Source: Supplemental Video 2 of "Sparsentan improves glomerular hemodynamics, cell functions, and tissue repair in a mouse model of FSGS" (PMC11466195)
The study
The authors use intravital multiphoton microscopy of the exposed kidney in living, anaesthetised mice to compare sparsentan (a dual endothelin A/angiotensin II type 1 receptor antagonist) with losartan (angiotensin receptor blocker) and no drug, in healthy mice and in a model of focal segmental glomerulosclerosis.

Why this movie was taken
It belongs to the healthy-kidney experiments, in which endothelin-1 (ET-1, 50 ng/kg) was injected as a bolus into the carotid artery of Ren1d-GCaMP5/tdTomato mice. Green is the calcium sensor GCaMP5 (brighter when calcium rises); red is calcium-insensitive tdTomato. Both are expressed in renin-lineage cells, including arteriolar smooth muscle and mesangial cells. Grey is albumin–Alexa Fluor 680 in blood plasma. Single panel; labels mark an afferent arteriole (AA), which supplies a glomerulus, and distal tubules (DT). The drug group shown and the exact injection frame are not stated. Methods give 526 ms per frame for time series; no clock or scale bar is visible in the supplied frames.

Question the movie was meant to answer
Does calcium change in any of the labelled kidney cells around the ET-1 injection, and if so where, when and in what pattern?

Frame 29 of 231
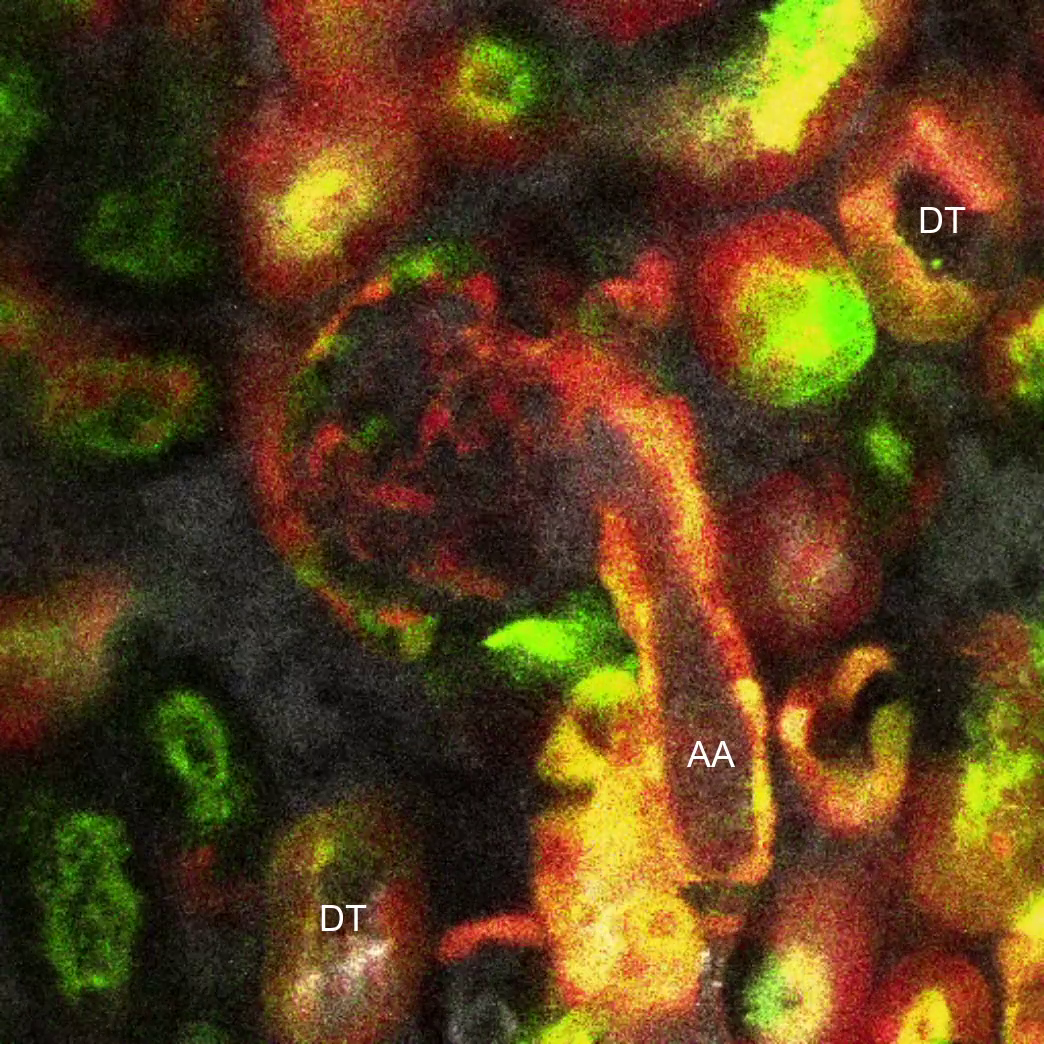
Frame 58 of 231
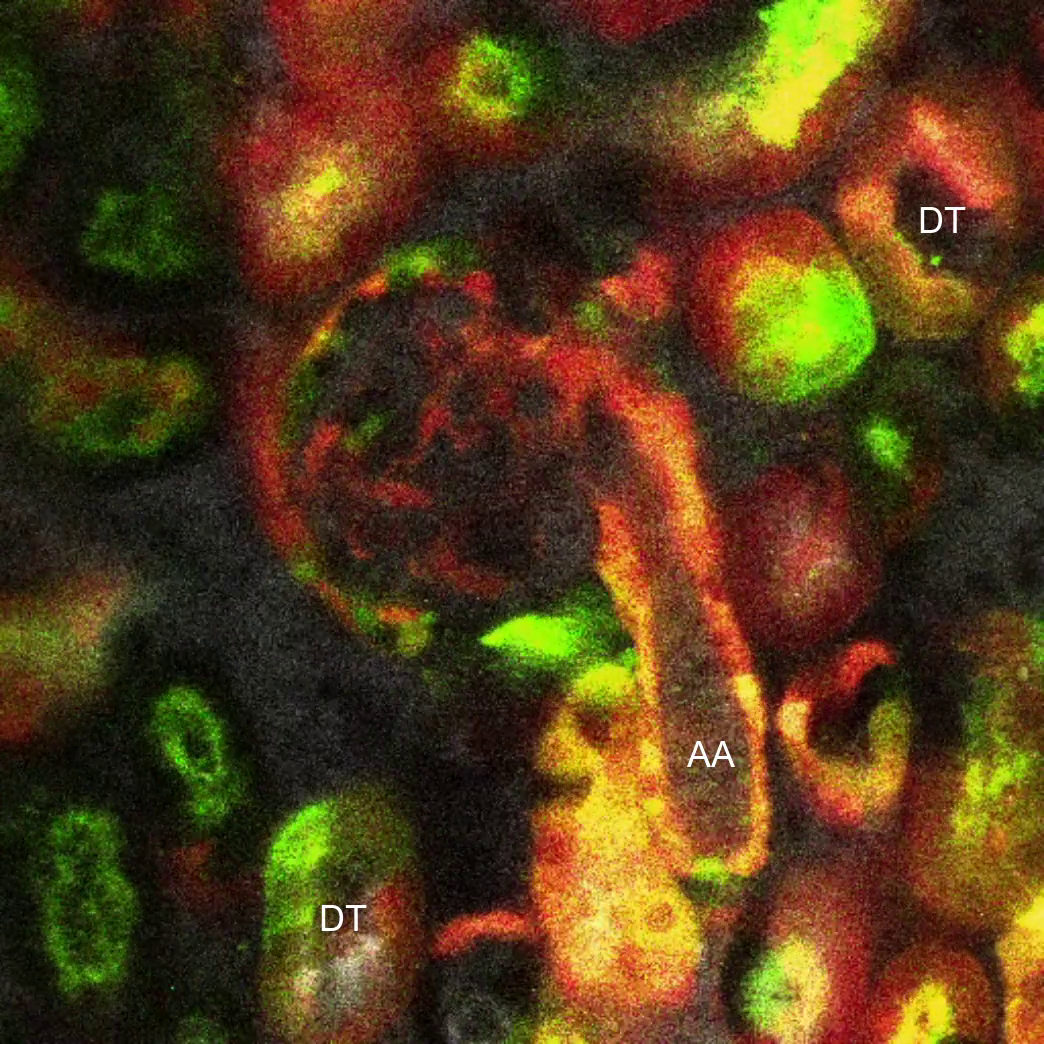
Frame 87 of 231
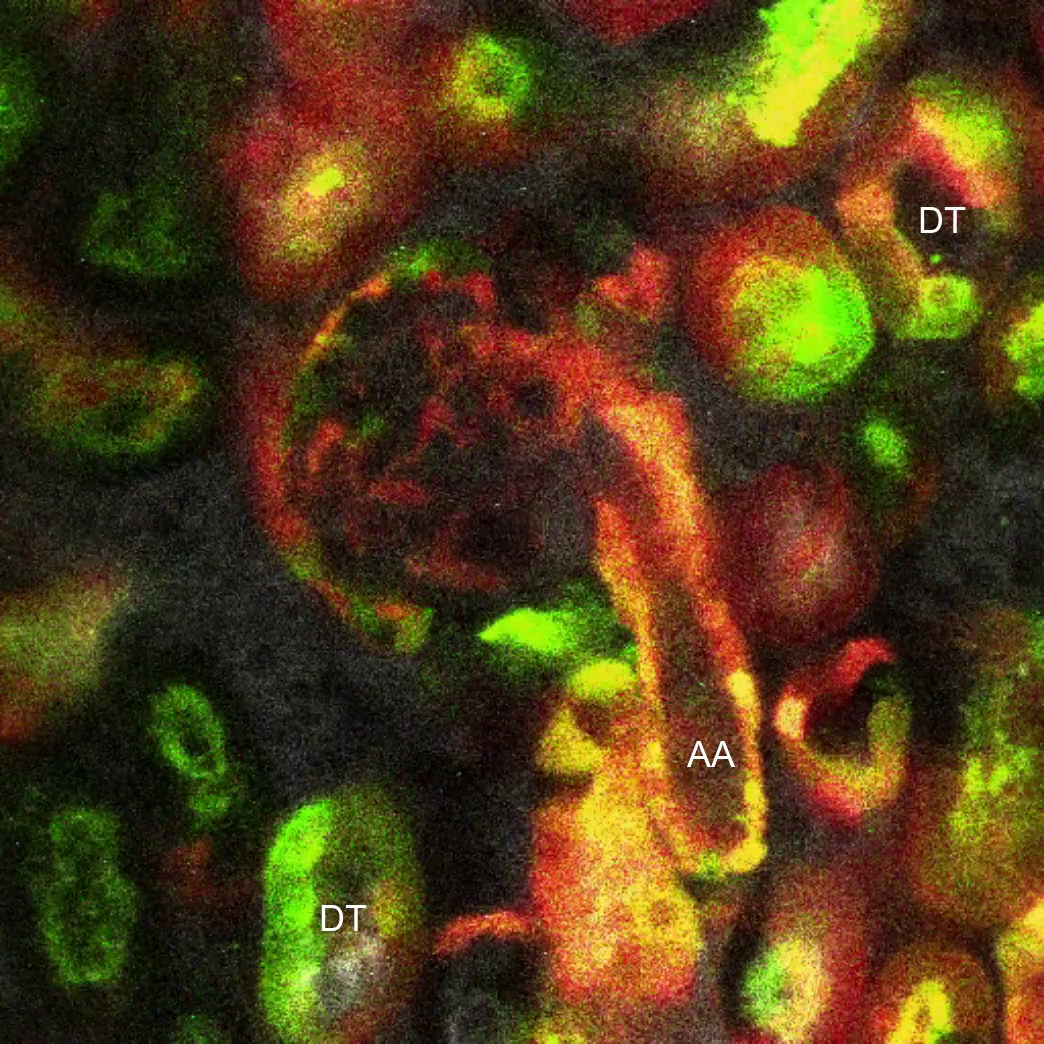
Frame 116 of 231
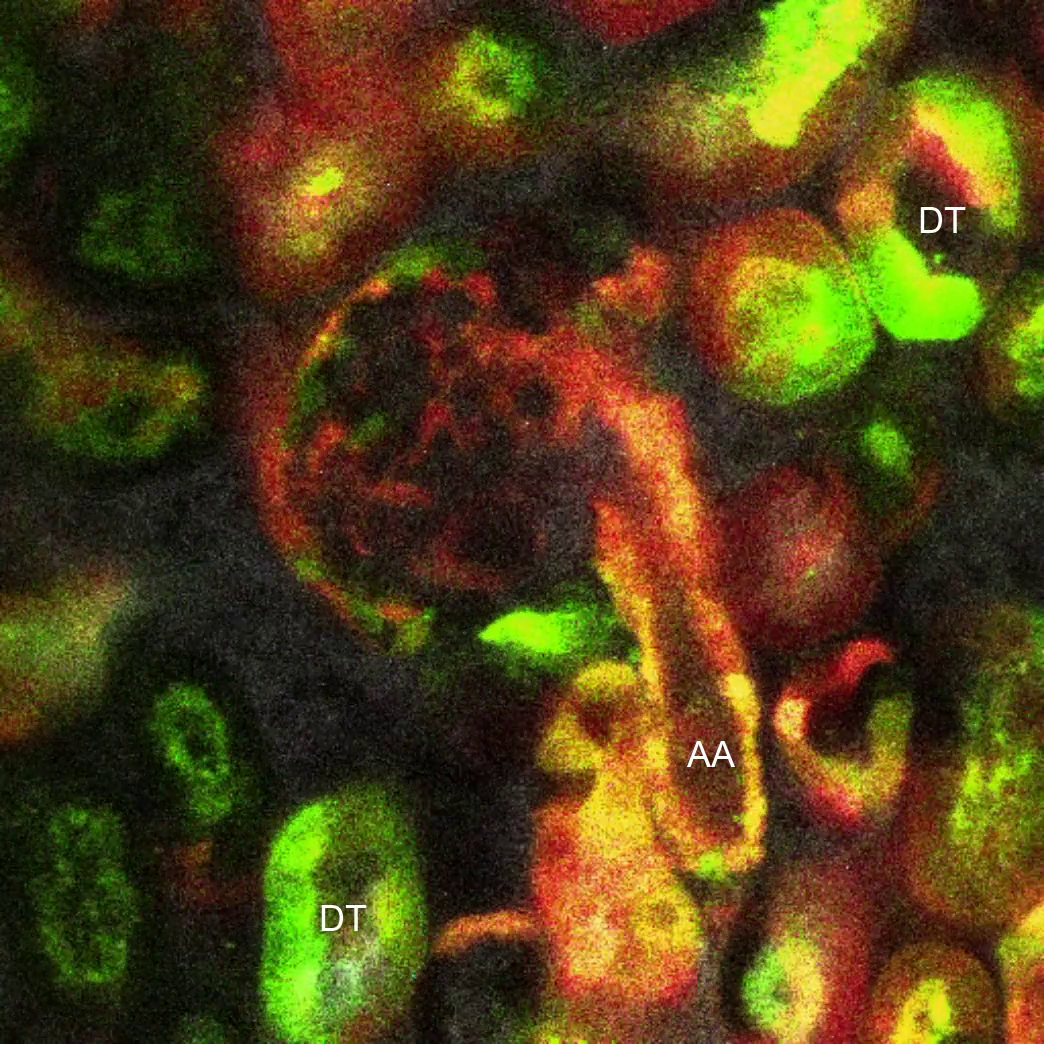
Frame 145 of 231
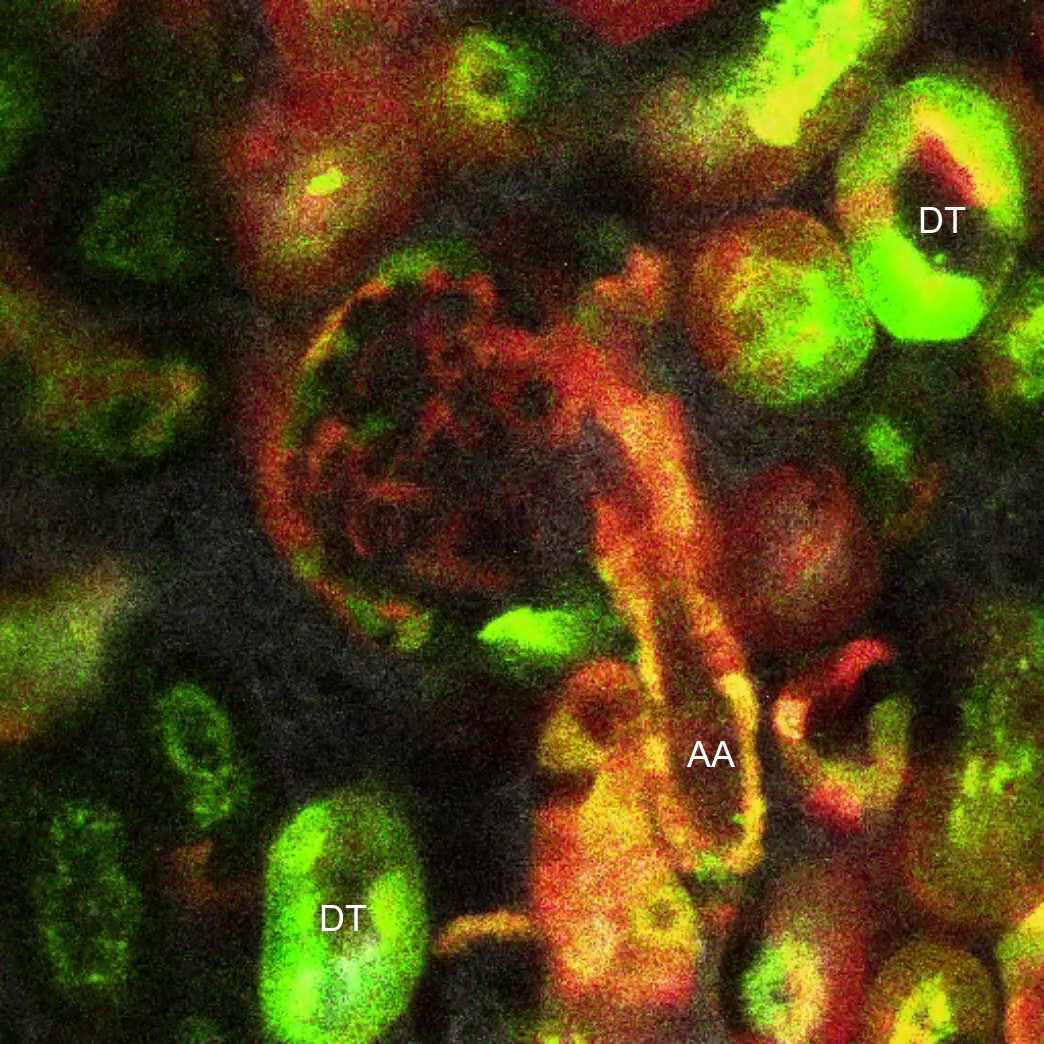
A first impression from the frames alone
The cell that loses calcium first gained GCaMP5 as the arteriole constricted: a delayed on-off response. Seen: in frames 1-20 the tip is a blurred, modest signal. By frame 27, when the arteriole constricts, it is a sharp, bright GCaMP5-rich cap. It holds for roughly 40 s, then fades from about frame 112 and is tdTomato-dominated by frames 125-139. The notes treat it as a cell with high resting calcium that falls, which misses the earlier rise. Inference: a tubular cell may sense arteriolar closure or ET-1 with a long pulse that ends as other cells begin to rise. Main caveat: a tissue shift at frames 20-27 could have brought the cell into focus. The later fall has no obvious shift and tdTomato persists.

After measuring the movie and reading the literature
Apparent calcium rise looks like focus shift
One kidney tubule cell beside the constricting arteriole seems to switch its calcium on and later off, but the calcium-insensitive red dye brightens at the same moment, so tissue movement probably brought the cell into view (a hidden calcium rise cannot be excluded), and only the later fall is well supported.

First, what could not be tested: there is no z-stack, vehicle injection, unclipped data or cell stain. Everything below concerns one cell and one event in one movie.

The cell caps what looks like the lumen of a reporter-rich tubule against the afferent arteriole. It sharpens and turns bright green as the arteriole begins to constrict, then loses green. The first reader proposed a long calcium pulse. The two halves probably have different causes.

The brightening is real, but tdTomato, which ignores calcium, brightens too: red 153 to 210, green 187 to 233. Both dip at frame 22 and leap at frame 23. Local registration, flat until frame 21, then begins to move; in red alone the outline nearly vanishes at frame 22 and returns sharper. Elsewhere 109 of 490 reporter-positive tiles gain red at this time. When green later collapses by 149 units, red loses only 16 and stays near 200, above its initial 153, although the adjacent tubule fades. So the red gain is not leaking green; the cell is better placed after frame 23. Axial movement is inferred.

Three measurements count against a pure focus account. After onset 80-87% of core cap pixels are near the green ceiling, so the apparently equal 1.7-fold gains prove little. Before full clipping, frames 23-24 sit slightly above baseline ratio, under 2 SD. Deeper layers of the cap gain ratio (0.89 to 1.04), which I attribute to its edge moving, while the unclipped upper edge is flat (1.45 to 1.44). A true pulse riding on the shift therefore keeps 14%.

The fall is sound. Green/red drops from 1.06 to 0.40, half by frame 121, with red nearly steady and little movement. At a 0.5 log2 threshold it is the only losing region against 11 gaining; at 0.3, two small ones near the arteriole join it. The same ratio detects arteriolar muscle and distal tubule responses. High resting calcium followed by loss is the simplest reading; its identity and link to ET-1 are untested.

No clean repeat appears in the 1 other movie, which used a different stimulus: one profile is steady, another ambiguous because red also changes.

The paper reports distal tubule rises in this movie; the passages read and Figures 1, 2, 3, 5 do not show this cell. The nearest method paper opened, PMC7318612, describes z-motion mimicking GCaMP signals. The on-response scores low; the off-response is a single unreplicated cell.

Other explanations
1. True calcium rise together with a focus shift: about 15%. For: clipping, frames 23-24 (+12% background-subtracted, <2 SD), lower-layer ratio gain. Against: shared dip and onset frame, flat ratio in the unclipped upper edge (1.45 -> 1.44), large lasting red gain. 
2. Calcium rise alone, with red being bleed-through: about 1%. Against: red persists when green is gone. 
3. Sideways ROI movement only: about 2%. Against: edge-tracked ROI and direct view still brighten. 
4. For the fall, focus loss or bleaching: about 5%. Against: red holds, little local shift, one strong losing region. A green-only loss through pH, leak or quenching: about 5%, untested.

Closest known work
PMC11466195 (opened): same movie; reports distal tubule rises, not this cell or its fall. 
PMC7318612 (opened): z-motion makes GCaMP signals appear to change in multiphoton imaging and is corrected with a calcium-independent red channel; same kind of artefact, but mouse cortex and with a reference volume, which is lacking here. 
Abstract only: PMC7187339 (motion artefacts in intravital multiphoton); PMC4332218 (endothelin and calcium in juxtaglomerular cells); PMC12695021 (PIEZO2 and calcium in renin cells). 
Left as new: nothing for the rise. For the fall, one undescribed cell; searches 16, 17, 19, 20, 21, 26 and 27 turned up no tubular ET-1 off-response, though they match titles and abstracts only.

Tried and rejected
Repeated or spliced frames: none. Bleed-through as the source of red gain: rejected. Equal 1.7-fold gains as proof of no calcium rise: withdrawn, since the core is 80-87% clipped and the gains depend on background. Lower-flank ratio rise (0.56 -> 0.89; 0.89 -> 1.04 raw at 36 px): counts against me; probably edge motion plus over-subtraction (late green goes negative), not proven. Display gamma 2.2 does not reverse the result (1.56 -> 1.64 at frames 23-24 -> 1.25). Apical-to-basal order of the fall: 90% level at frames 99-104 at 24-36 px depth and 113 at the edge, confounded by clipping and mixed tissue, no claim. Pulse ending as other cells begin: one distal tubule cell was half-risen at frame 65, others at 102-138, so only loosely true.

